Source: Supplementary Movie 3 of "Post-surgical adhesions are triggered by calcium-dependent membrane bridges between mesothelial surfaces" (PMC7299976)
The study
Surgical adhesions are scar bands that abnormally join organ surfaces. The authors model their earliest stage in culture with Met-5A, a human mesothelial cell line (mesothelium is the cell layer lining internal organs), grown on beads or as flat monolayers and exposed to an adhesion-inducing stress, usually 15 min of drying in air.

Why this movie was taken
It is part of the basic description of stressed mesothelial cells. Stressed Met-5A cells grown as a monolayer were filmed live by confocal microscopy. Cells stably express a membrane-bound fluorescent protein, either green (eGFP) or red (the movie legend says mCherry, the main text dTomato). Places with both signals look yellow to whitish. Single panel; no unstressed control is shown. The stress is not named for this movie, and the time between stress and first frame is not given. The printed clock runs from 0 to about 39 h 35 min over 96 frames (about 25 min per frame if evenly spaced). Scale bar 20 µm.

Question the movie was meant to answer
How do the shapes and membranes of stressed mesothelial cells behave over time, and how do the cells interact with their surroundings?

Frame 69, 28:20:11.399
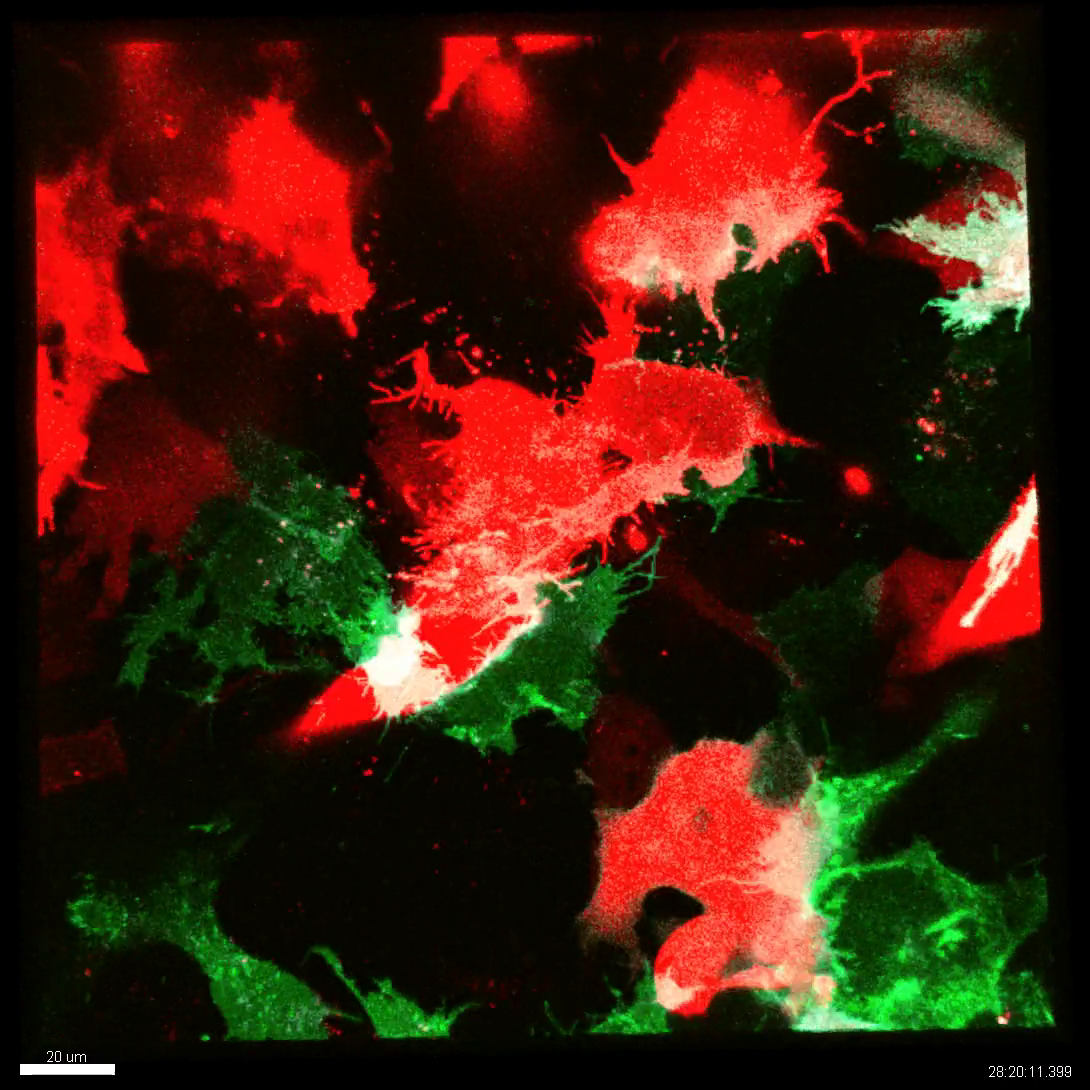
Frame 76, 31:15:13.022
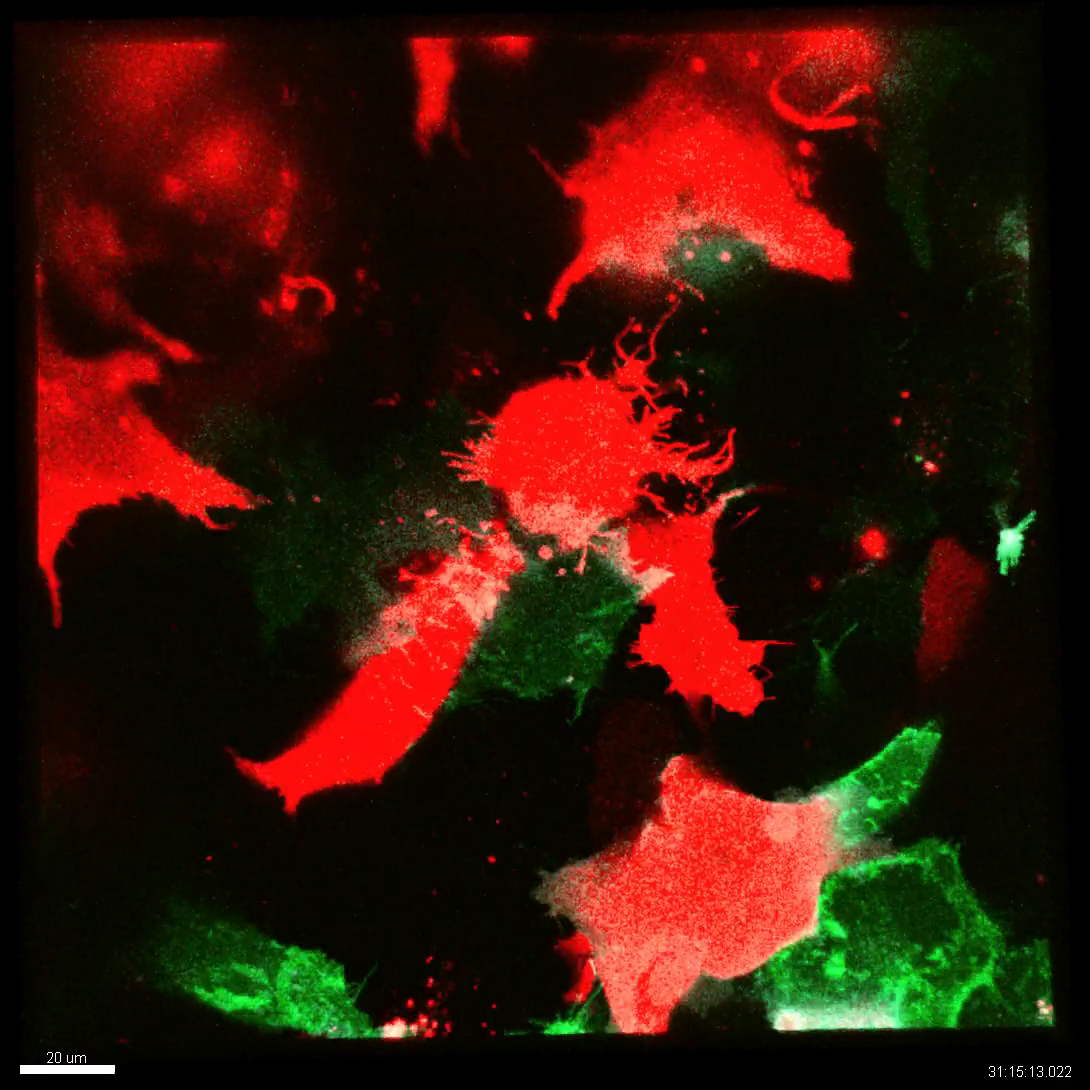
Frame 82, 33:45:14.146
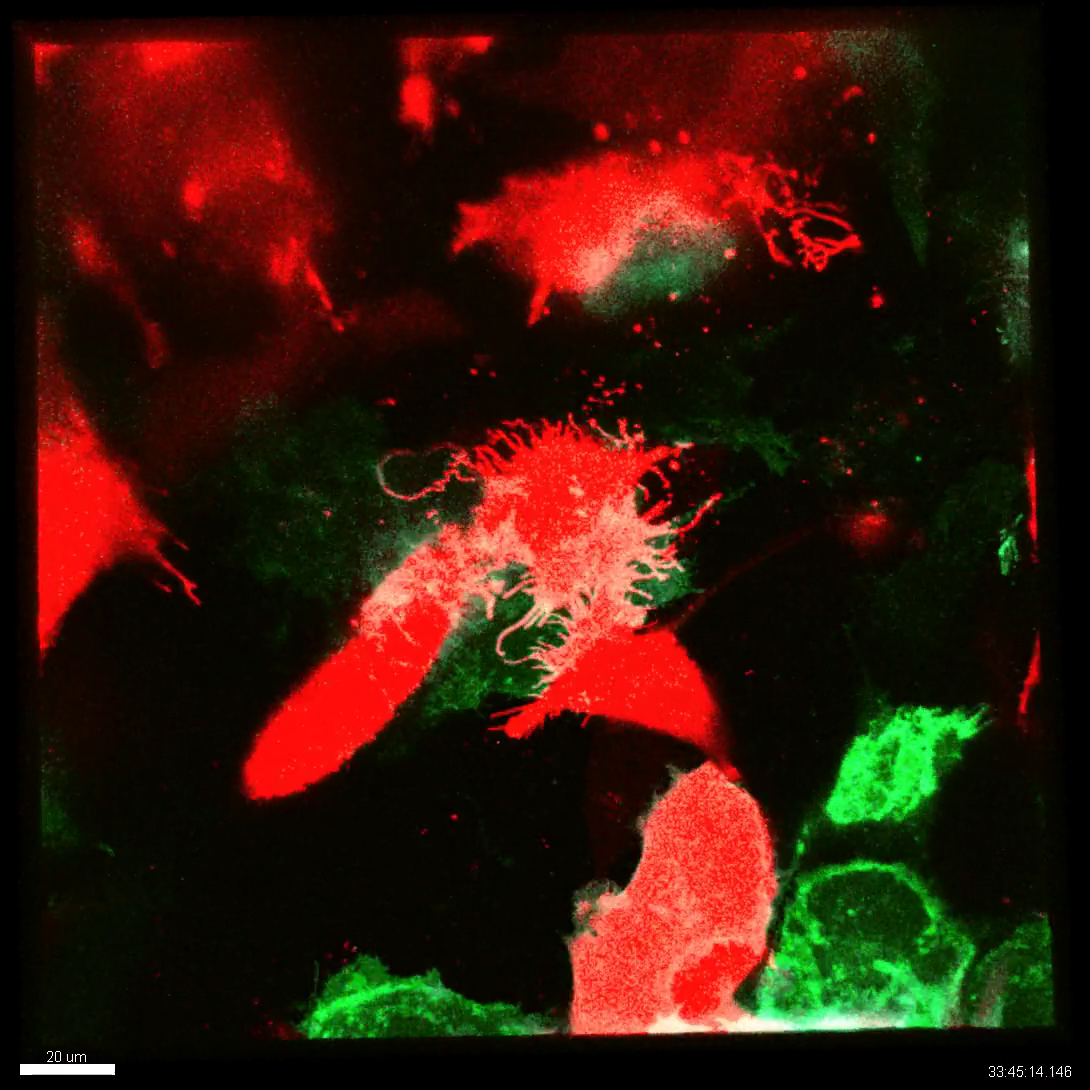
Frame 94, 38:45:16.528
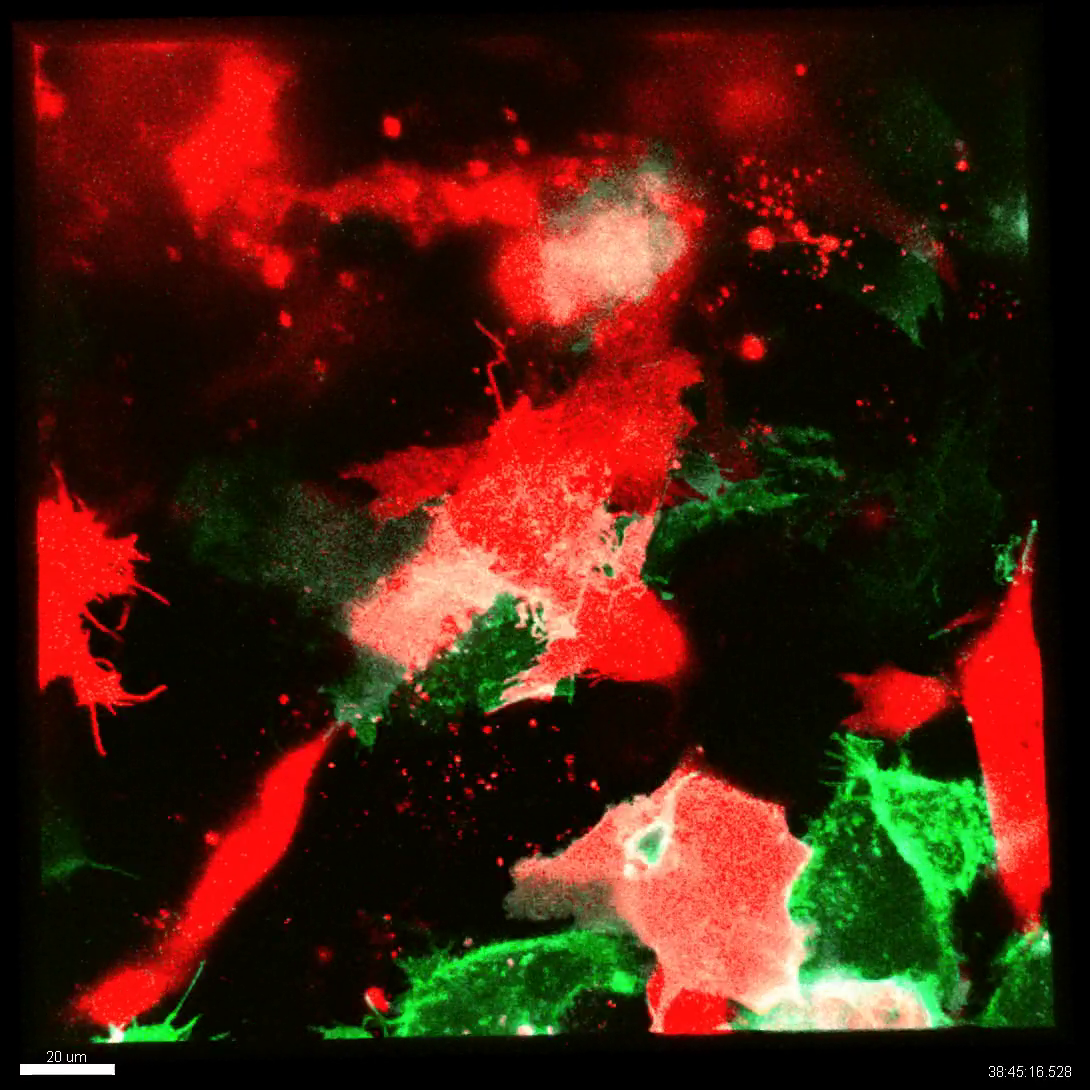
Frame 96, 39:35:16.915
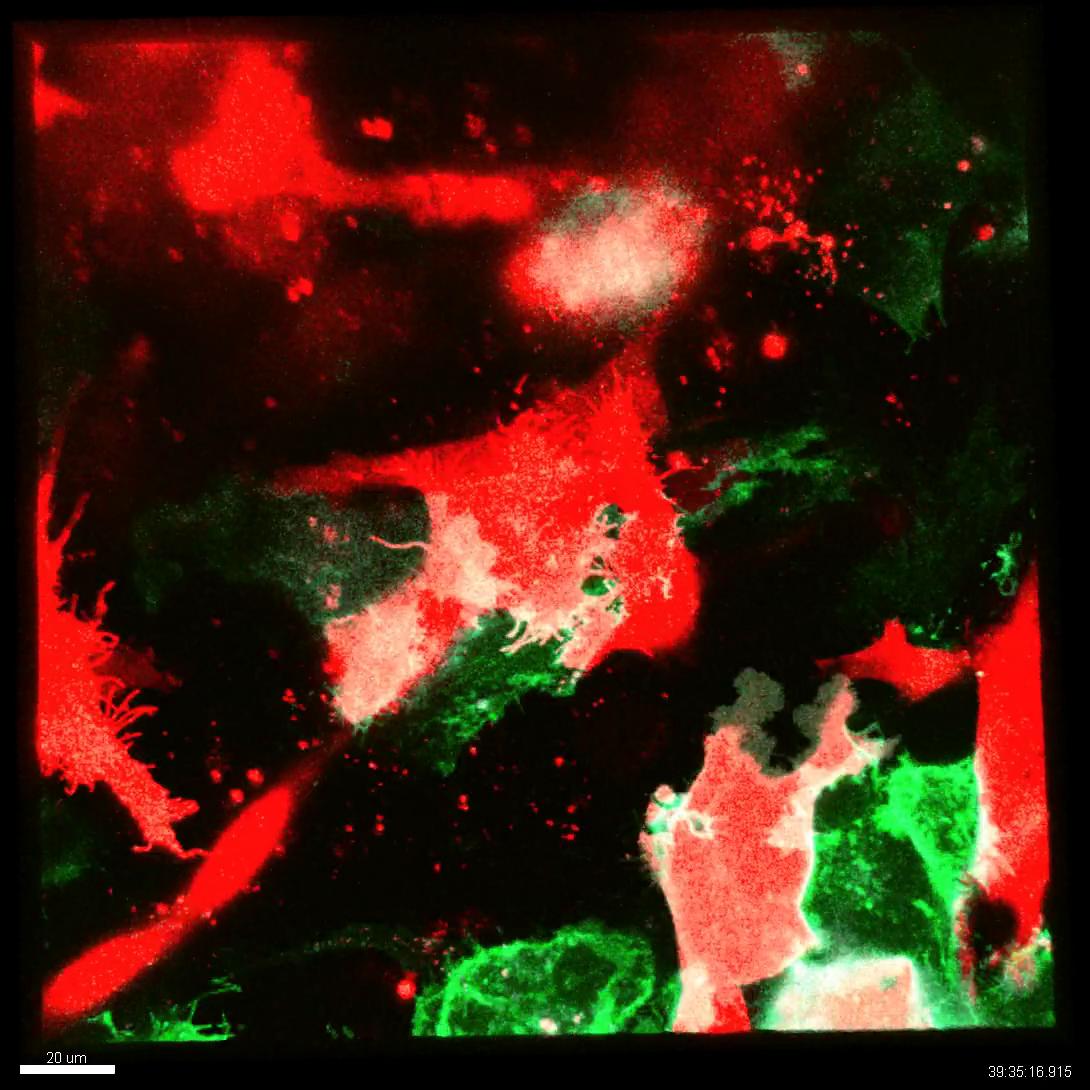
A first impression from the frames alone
A same-label bridge forms late and thickens instead of thinning. Seen: a forked process leaves the upper cell at about 35-36 h. By 37:05 it joins the blurred mass roughly 50 µm away, and by 38:20-39:35 it is a much thicker, continuous-looking band. Other bridges thin or break. Inference: cytoplasmic inflow, several processes bundling, two cells crawling along one another, or fusion. Its blur suggests it lies above the plane of the sharp cells, so it may be suspended. The notes do not describe it.

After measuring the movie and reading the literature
A moving cell lump fills the late bridge
Late in the film a red arm reaches across a gap and, in this single case, seems to thicken because a large lump of cell moves into it and draws away from where it started, most likely ordinary crawling, although the film cannot show whether the lump is a whole cell.

The first reader saw a red process join a distant red mass and grow into a thick band, unlike bridges that thin or break. Three tests that would settle its nature cannot be run here: a nuclear label, depth sections and bleaching. What follows rests on one bridge in one movie.

The process begins as a broad, forked arm from red material around a green-containing dome (frames 84-88). Its tip advances about 24 µm and meets the blurred mass, in projection, at frame 90 (37:05). Contact comes at the narrowest stage: 5.7-6.5 µm mid-span, against about 7-11 µm shortly before. The arm then widens to 11-13.5 µm (frames 94-95) and falls to 9-11 µm at frame 96; next to the mass it narrows from 13.4 to 6.7 µm. So the sequence is broad, narrow, broad, not steady thickening.

The late widening is a bright lump entering from the dome side. Its rear edge moves 5-7 µm leftwards between frames 93 and 96 at nearly all settings tried, more than the dome's own 2.5 µm shift since frame 92, and a dip opens behind it (about 250 to 120-150). Material flowing through a standing bridge should have stayed joined to its source. Crawling fits better: process first, body next, rear last. One other cell, the lower-left spindle, shows this more clearly: its front process widens while its rear neck goes from 11.6 µm to about zero. Thickening and thinning bridges can thus be two ends of one moving cell.

Several measurements weaken this reading. The lump's length is steady only at mid thresholds, its front stalls after frame 94, and the dome loses no measurable red, so something red stays behind. That leaves the paper's akropodium, a large lobe that moves independently of the main body, as the main rival at about 18%; crawling of a whole cell gets about 65%. Inflow and fusion are unlikely, and same-colour cells cannot test fusion. Focus drift alone is unlikely because debris sharpness is flat, but the mass sharpens, so a local height change may contribute. Suspension cannot be judged.

The paper describes the film only as dynamic protrusions engaging their surroundings; Figs 2 and 3 and Supplementary Fig. 4 do not show this event. None of five other movies can test a repeat. Body movement along a leading process (PMC3522601) and cells widening a bridge as they pass (PMC2812493) are published in other cell types. This is most likely ordinary migration.

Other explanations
1. Akropodium (the source paper's large, independently moving protrusion holding up to 25% of cell volume): a secondary lobe moves out and the main body stays. For: the dome keeps its red, the lump is about 18 µm long and 9-13 µm wide, near the published 10-35 µm, and roughly a fifth of the saturated red area lies in the band (159-182 of about 720-760 µm2; crude because saturated). Against: a broad dip parts it from the dome. About 18%; not excluded.
2. Cytoplasmic inflow through a continuous bridge, or same-colour fusion. For: the mass brightens as the band widens; dome red does not fall; segment grows at the lowest threshold. Against: the rear edge moves away from the supposed source at almost every setting. About 7%. Same-label cells cannot test fusion.
3. Focus or height change alone. For: the mass sharpens and brightens. Against: debris sharpness flat, segment rear shifts more than the dome. About 5% as sole cause; may contribute.
4. A separate third cell, or several processes bundling. For: small knobs along the band at frame 94. Against: no separate cell seen entering. About 5%.
Suspension above the plane: cannot tell from one rendered view.

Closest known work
Nearest, opened in passages: PMC3522601, Schwann cells send out a long process, the nucleus moves along it and the rear retracts. Same sequence; differs in cell type, and there the nucleus was followed.
PMC2812493 (passages opened): bronchial epithelial bridges 1-20 µm wide, some hovering; what appear to be whole cells move through and expand the bridge locally. Same: transient widening by a moving cell. Differs: longer, pre-existing bridges.
PMC7299976 (source, opened): bridging protrusions and akropodia in the same cell line; not a bridge being filled.
Listed only, not opened: PMC3302868, PMC4215694 (tunnelling nanotubes in mesothelioma), PMC7490296 (neuronal leading process).
Left as new: only that one stressed Met-5A cell appears to do this; no new principle.

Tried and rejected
Fixed-threshold column widths were noisy as debris and the dome entered the window; replaced by a ridge-following half-maximum width, still wrong at frame 91. Automatic tail-valley at fixed rows was ambiguous; replaced by strip profiles and segment edges. The claim of constant segment length from a check used one threshold and did not survive the 24-setting check in full, so it was narrowed to the rear shift. Green leakage was tried against red saturation; the band is barely visible in green. Global focus drift rejected as sole cause. Loss of red from the dome was tested and not found. Five literature searches surfaced no mesothelial paper on this sequence.

